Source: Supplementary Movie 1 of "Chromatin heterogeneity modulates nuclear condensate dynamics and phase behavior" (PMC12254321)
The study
The authors use live imaging of cultured human cells to ask how the spatial organisation of chromatin relates to the formation, size and motion of nuclear condensates, both engineered and endogenous. Chromatin is altered with drugs in other experiments.

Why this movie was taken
It is the untreated, wild-type U2OS example of the engineered system, called Corelet. One part is a 24-unit ferritin (FTH1) "Core" carrying iLID, mGFP and a nuclear localisation signal; the other is an intrinsically disordered region (IDR) fused to mCherry and SspB. Blue light makes iLID bind SspB, bringing IDRs onto the Cores. The single panel shows one nucleus; green is most likely the mGFP-tagged Core. The IDR is not stated for this file (probably FUS N). The methods give 488 nm time-lapse at 1.2 frames per second for 3 min, which fits the 209 frames, but no clock is printed. Scale bar 5 µm.

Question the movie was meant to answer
How does the distribution of the Core signal in the nucleus behave over time under blue light?

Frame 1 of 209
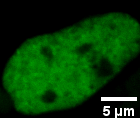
This is the nucleus of a living U2OS cell carrying a light-switchable condensation system. Each Core is a ferritin shell of 24 subunits, held in the nucleus by its localisation signal and displaying up to 24 iLID sites. Blue light exposes iLID's binding peptide, SspB docks, and each Core gains a coat of IDRs. Weak IDR–IDR contacts, made multivalent in this way, can drive Cores to demix from the nucleoplasm once concentration and IDR-to-Core ratio are high enough. The 488 nm light that excites mGFP also activates iLID, so imaging is itself the trigger. The experiment asks how droplets form, grow and move while embedded in chromatin, here left undisturbed by drugs.

At this moment the Cores are still dispersed: mGFP fills the nucleoplasm with no bright foci, so the system is in its one-phase state, at or just after light onset. The cytoplasm is nearly dark, as nuclear import predicts. Several depleted patches, the larger ones about 2 µm across, are probably nucleoli, whose dense RNA–protein interior excludes such a large particle. The fainter mottling elsewhere probably reflects Cores being partly excluded from denser chromatin, though with no DNA marker, and with some detector noise, that remains an inference.

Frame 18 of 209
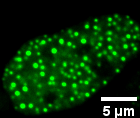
The nucleus has crossed the phase boundary, and its Cores have demixed into condensates. By the very next frame (about 0.8 s at the stated rate) more than 100 small foci fill the nucleoplasm, while mGFP between them has fallen by about a third. Part of that first drop may be bleaching, because the whole-nucleus signal also falls, but mGFP between foci keeps declining afterwards while the total holds steady, as expected when dispersed Cores feed a dense phase. In HeLa cells, light-driven iLID–SspB recruitment has a half-time of about 5 s (PMC10393062), so partial IDR loading may already have sufficed, suggesting strong supersaturation; an unrecorded delay before the second frame is also possible. The frames cannot separate nucleation from spinodal decomposition.

Over the next 13 s or so the condensates coarsen: fewer, larger ones remain, the biggest about 0.8–0.95 µm across. Coalescence contributes directly. Beside one nucleolus-like void, two touching droplets become one round droplet, and another pair passes through an elongated shape before rounding up within seconds, which indicates liquid-like material. Continued Core capture or Ostwald ripening may add growth, and some foci may simply leave the focal plane.

The large voids stay largely droplet-free, supporting their reading as nucleoli. Most larger droplets shift only slightly, consistent with confinement by surrounding chromatin, which is unlabelled here.

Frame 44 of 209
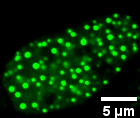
The condensates have moved from rapid formation into slower coarsening, now driven visibly by collisions between neighbours. Over about 22 s (at the stated frame rate), a cluster of small foci in the central nucleoplasm becomes fewer, larger droplets, and an elongated pair near the nuclear edge rounds into one. In the narrower lobe, two neighbours are replaced by a single larger droplet. The biggest condensates reach about 0.9 µm, and the mGFP between droplets dims a little more, so continued Core capture probably adds growth. Ripening cannot be excluded, because faint foci may be shrinking or leaving focus.

Not every encounter ends in fusion: one pair beneath the nuclear edge appears joined, separates, then overlaps and separates again. The droplets may be passing at different depths, or intervening chromatin may keep their surfaces apart. Most large droplets stay within a fraction of a micrometre of their earlier positions, as expected if chromatin confines them and limits which neighbours meet.

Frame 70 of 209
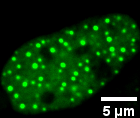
The condensates reverse course: after slow coarsening, they are partly dissolving back into the nucleoplasm. For about 21 s little changes, apart from touching pairs that part again and a diffuse patch in the central nucleoplasm giving way to one round droplet, by merging or by moving into focus. Then, in a single frame step, mGFP between droplets rises by about half, many faint foci vanish and surviving droplets shrink, the larger ones from about 0.9 to 0.8 µm. Brighter excitation or a focal shift alone would not readily explain these opposite changes, so Cores are probably leaving the dense phase.

The likely cause is loss of blue light: dark iLID releases SspB, Cores shed IDRs and the one-phase state becomes favoured. In HeLa cells iLID–SspB recruitment decays with a half-time of about 20 s (PMC10393062), too slow for one 0.8 s frame, so an unrecorded dark pause probably lies here. The droplets' own motion supports this: across that one step survivors move relative to each other about twice as far as usual, roughly what they normally cover in 7–11 s. The frame count therefore probably understates elapsed time. Most survivors shrink close to their former positions, while the nucleolus-like voids stand out again as the returning Cores remain excluded.

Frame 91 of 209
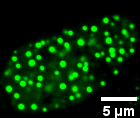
The condensates recover from partial dissolution: within three frames (about 2.5 s at the stated rate), Cores leave the nucleoplasm and re-enter the dense phase, so mGFP between droplets drops as droplets enlarge. This is what returning blue light should do, with iLID recapturing SspB and Cores regaining IDRs, and it supports the suspected dark pause, although no light record confirms it. Most regrowth occurs on survivors near their former positions, as expected when existing droplets absorb the released Cores, although some faint foci also reappear.

One close pair in the central nucleoplasm becomes a single round droplet during this burst. Change then slows: the nucleoplasm dims a little further and the largest droplets stay near 1 µm. Several neighbours come into contact, yet a pair in the narrower lobe remains a distinct doublet for about 15 s. They may overlap at different depths, or intervening chromatin may delay fusion; slower material relaxation is also possible.

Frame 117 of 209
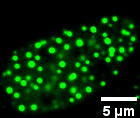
The condensates settle into near-arrested coarsening: Cores are now largely partitioned, so growth depends on droplets meeting, and few meetings end in fusion. Over about 22 s, mGFP between droplets falls only slightly and the largest stay near 1 µm. Most jiggle within a few tenths of a micrometre, consistent with confinement by unlabelled chromatin.

Contacts remain reversible. In the central nucleoplasm a touching pair separates within about 4 s, and nearby a cluster becomes one elongated body that never stays round. The narrower-lobe doublet looks almost merged, then necked again, more than once, but its long axis shortens unevenly, from about 1.35 µm to between 1.0 and 1.25 µm. Its partners are therefore drawing together. Earlier pairs rounded within seconds, so something delays this one: chromatin holding surfaces apart, partners overlapping at different depths, or a slow, incomplete fusion. The frames do not decide between these.

Some small droplets fade while blurred ones sharpen, including a diffuse patch at the nuclear edge that resolves into two foci. Such opposite changes fit movement through the focal plane, though ripening could contribute to the fading.

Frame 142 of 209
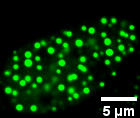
Coarsening remains slow, but a delayed fusion now completes. In the narrower lobe, one long-lived doublet loses its neck, becomes nearly round within about 11 s (at the stated rate) and stays a single droplet about 1.0 µm across, close to what combining two volumes predicts. Its partners must have lain at the same depth by then, so this pair could meet and merge. Its condensates are still liquid enough to round up. The delay may have lain in bringing their surfaces together, perhaps by draining intervening chromatin, but because the doublet compacts gradually rather than snapping round, slower relaxation could also contribute.

Elsewhere, contact still does not ensure fusion. The elongated body in the central nucleoplasm resolves into two lobes, suggesting that its droplets never merged. Two neighbours beside it come together yet stay elongated for over 10 s. mGFP between droplets changes little, so Core capture is no longer the main driver. Most droplets still only jiggle, consistent with confinement by unlabelled chromatin, and a few faint foci fade or sharpen, probably by crossing the focal plane.

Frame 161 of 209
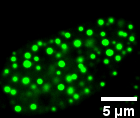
The condensates still coarsen by occasional fusion, and one fusion now shows which step is slow. In the broader lobe, two neighbours about 0.9 µm across stay distinct for roughly 10 s (at the stated rate), draw together, then become one round droplet within about 2.5 s. Its diameter of about 1.1 µm is what adding their volumes predicts. Because rounding is much quicker than the approach, the dense phase is still fluid here, which weakens slow relaxation as the general brake. Bringing surfaces together is probably limiting, with unlabelled chromatin the likely obstacle.

Contact elsewhere remains reversible. A narrower-lobe pair looks almost fused, then necks again, and both central doublets regain clear waists, one after briefly parting, so these pairs probably overlapped in depth or touched without merging. mGFP between droplets hardly changes, so Core partitioning looks steady. Droplets along one nuclear edge shift together by about 0.3–0.4 µm, suggesting that nuclear movement or deformation carries them, rather than independent diffusion.

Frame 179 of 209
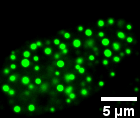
The condensates stay almost arrested. Cores are already partitioned, with mGFP between droplets and the largest sizes little changed, and no fusion clearly completes over about 15 s (at the stated rate). The narrower-lobe pair necks again before compacting into a smooth oval about 1.1 µm long. It has looked merged and then re-necked before, so overlap of partners at different depths is at least as likely as fusion. A neighbouring droplet blurs while a small focus comes up against it, so there too contact and overlap cannot be told apart.

The central doublets separate two explanations I had left open. In one, two sharp droplets draw apart until only a thin gap or narrow contact remains, so touching surfaces did not merge. In the other, one partner blurs while its neighbour stays sharp, then they overlap again, which indicates different depths. A droplet nearby likewise sharpens from a blur beside its neighbour, probably by moving into focus rather than forming anew.

Droplets in both lobes drift together by about 0.2 µm, keeping their arrangement, and the nuclear edge moves with them. The whole nucleus is therefore probably shifting and carrying its trapped condensates, which says little about chromatin flow inside it.

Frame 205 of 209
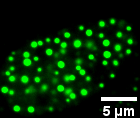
The condensates end this stretch nearly arrested: the Cores stay partitioned, mGFP between droplets hardly changes, and most droplets only jiggle over about 22 s (at the stated rate). The narrower lobe shows how easily focus mimics fusion. An irregular, partly blurred body with a small focus at its side becomes a sharp, round droplet in roughly 11 s, but at about 0.9 µm it is no larger than the same droplet was before it blurred. It has probably returned to focus; it may also have absorbed the small focus, which would add little volume. The neighbouring oval loses its second partner as a blur that separates and fades, leaving a round droplet of about 0.75 µm, so those two overlapped or touched without merging. Nearby, another droplet turns oval, its cause unclear.

In the broader lobe, the largest droplet and its neighbour close their gap and touch for about 7 s with a clear waist, so contact again precedes any fusion. Another pair overlaps, then parts. In a third, one partner blurs while the other stays sharp, which indicates movement in depth. Many small, separate droplets therefore persist, consistent with unlabelled chromatin limiting productive encounters, though this untreated nucleus alone cannot prove that.

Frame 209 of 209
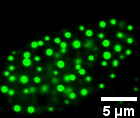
The system ends as it was, with Cores partitioned into many small condensates and no fusion completing in the last 3 s or so (at the stated rate). mGFP between droplets and the largest sizes stay the same, and most droplets move by 0.15 µm or less, consistent with confinement by unlabelled chromatin.

The largest droplet and its neighbour keep their waist, so their contact has now lasted about 10 s without merging, although the earlier fusion shows that such a pause can end abruptly. In the broader lobe, a smeared body resolves into two separate foci, so its partners had probably overlapped in projection or only touched. In the narrower lobe a faint partner sharpens again beside the droplet that had seemed merged with it, another sign that those two never fused, and one droplet stays oval, perhaps because a small neighbour lies against it or is moving into focus. The persistent limit therefore still appears to be getting droplet surfaces to join, but showing that chromatin sets it needs the drug-treated comparisons.

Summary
Blue light makes iLID on ferritin Cores bind SspB, giving each Core a coat of IDRs whose weak multivalent contacts let Cores demix. Times assume 1.2 frames per second. At frame 1 the Cores are dispersed and excluded from nucleolus-like voids. By frame 2 more than 100 foci have formed and mGFP between them has fallen. Up to about 57 s they coarsen, partly by fusing and rounding within seconds. In the single step to frame 70 (about 58 s) they partly dissolve, probably during an unrecorded dark pause that would make true elapsed times longer. Within three frames they regrow, mostly near their former positions. From about 75 s to the end (about 173 s), mGFP between droplets declines slowly, by roughly a quarter in all, through late Core capture, bleaching or both. Most droplets only jiggle, and occasional fusions produce droplets about 1.0–1.1 µm across. Many small condensates persist, consistent with confinement by chromatin, which is unlabelled here.

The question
The movie clearly answers the descriptive question: Core signal goes from diffuse (frame 1) to many discrete condensates (frame 18), which coarsen quickly and then slowly (frames 44, 117 and 209). Bright droplets in the focal plane fall from about 110 to about 50. The course is not monotonic, because Cores partly return to the nucleoplasm at frame 70 and have re-condensed by frame 91. The clearest late growth comes from rare fusions (frames 142 and 161), while droplets stay near their neighbours, wandering only about 0.15 µm relative to them in 17 s, and avoid the nucleolus-like voids. The movie only partly addresses why coarsening stalls. Chromatin is unlabelled and unperturbed, and one focal plane cannot always separate contact from overlap or shrinkage from defocus. Clipped display brightness also limits measurement of Core concentration inside droplets.

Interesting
First, after partial dissolution most droplets regrow near their former positions. Surviving remnants probably act as seeds, although local chromatin may also favour these sites. Across the dissolution step droplets move as far as they normally do in about 7–11 s, a rough estimate of the missing time. The regrowth is clear, its cause moderately sure. Logging the light and comparing partial with complete dissolution, with DNA labelled, would separate seeding from site memory.

Second, pairs linger before fusing, but differently: one rounds within about 2.5 s once drawn together, while another stays a doublet for over 40 s and compacts gradually. Joining surfaces, perhaps by clearing intervening chromatin, may be slower than fluid relaxation; in simulations the chromatin network raises an entropic barrier to nucleolar droplet merging (PMC8613291). I am moderately sure of the slow step, less so of chromatin's role. Fast volumetric imaging with labelled DNA, with and without chromatin drugs, would test it.

Third, a few faint foci appear outside this nucleus (frames 70, 117, 179 and 209). The main one brightens slowly through the movie and hardly dims at frame 70, when similarly faint nuclear foci mostly fade. That argues against a light-dependent cytoplasmic condensate and favours a neighbouring structure, such as a vesicle or part of another cell, drifting into focus. I have low confidence, as it is one dim object. Membrane and mCherry imaging, plus light-off reversal, would test this.

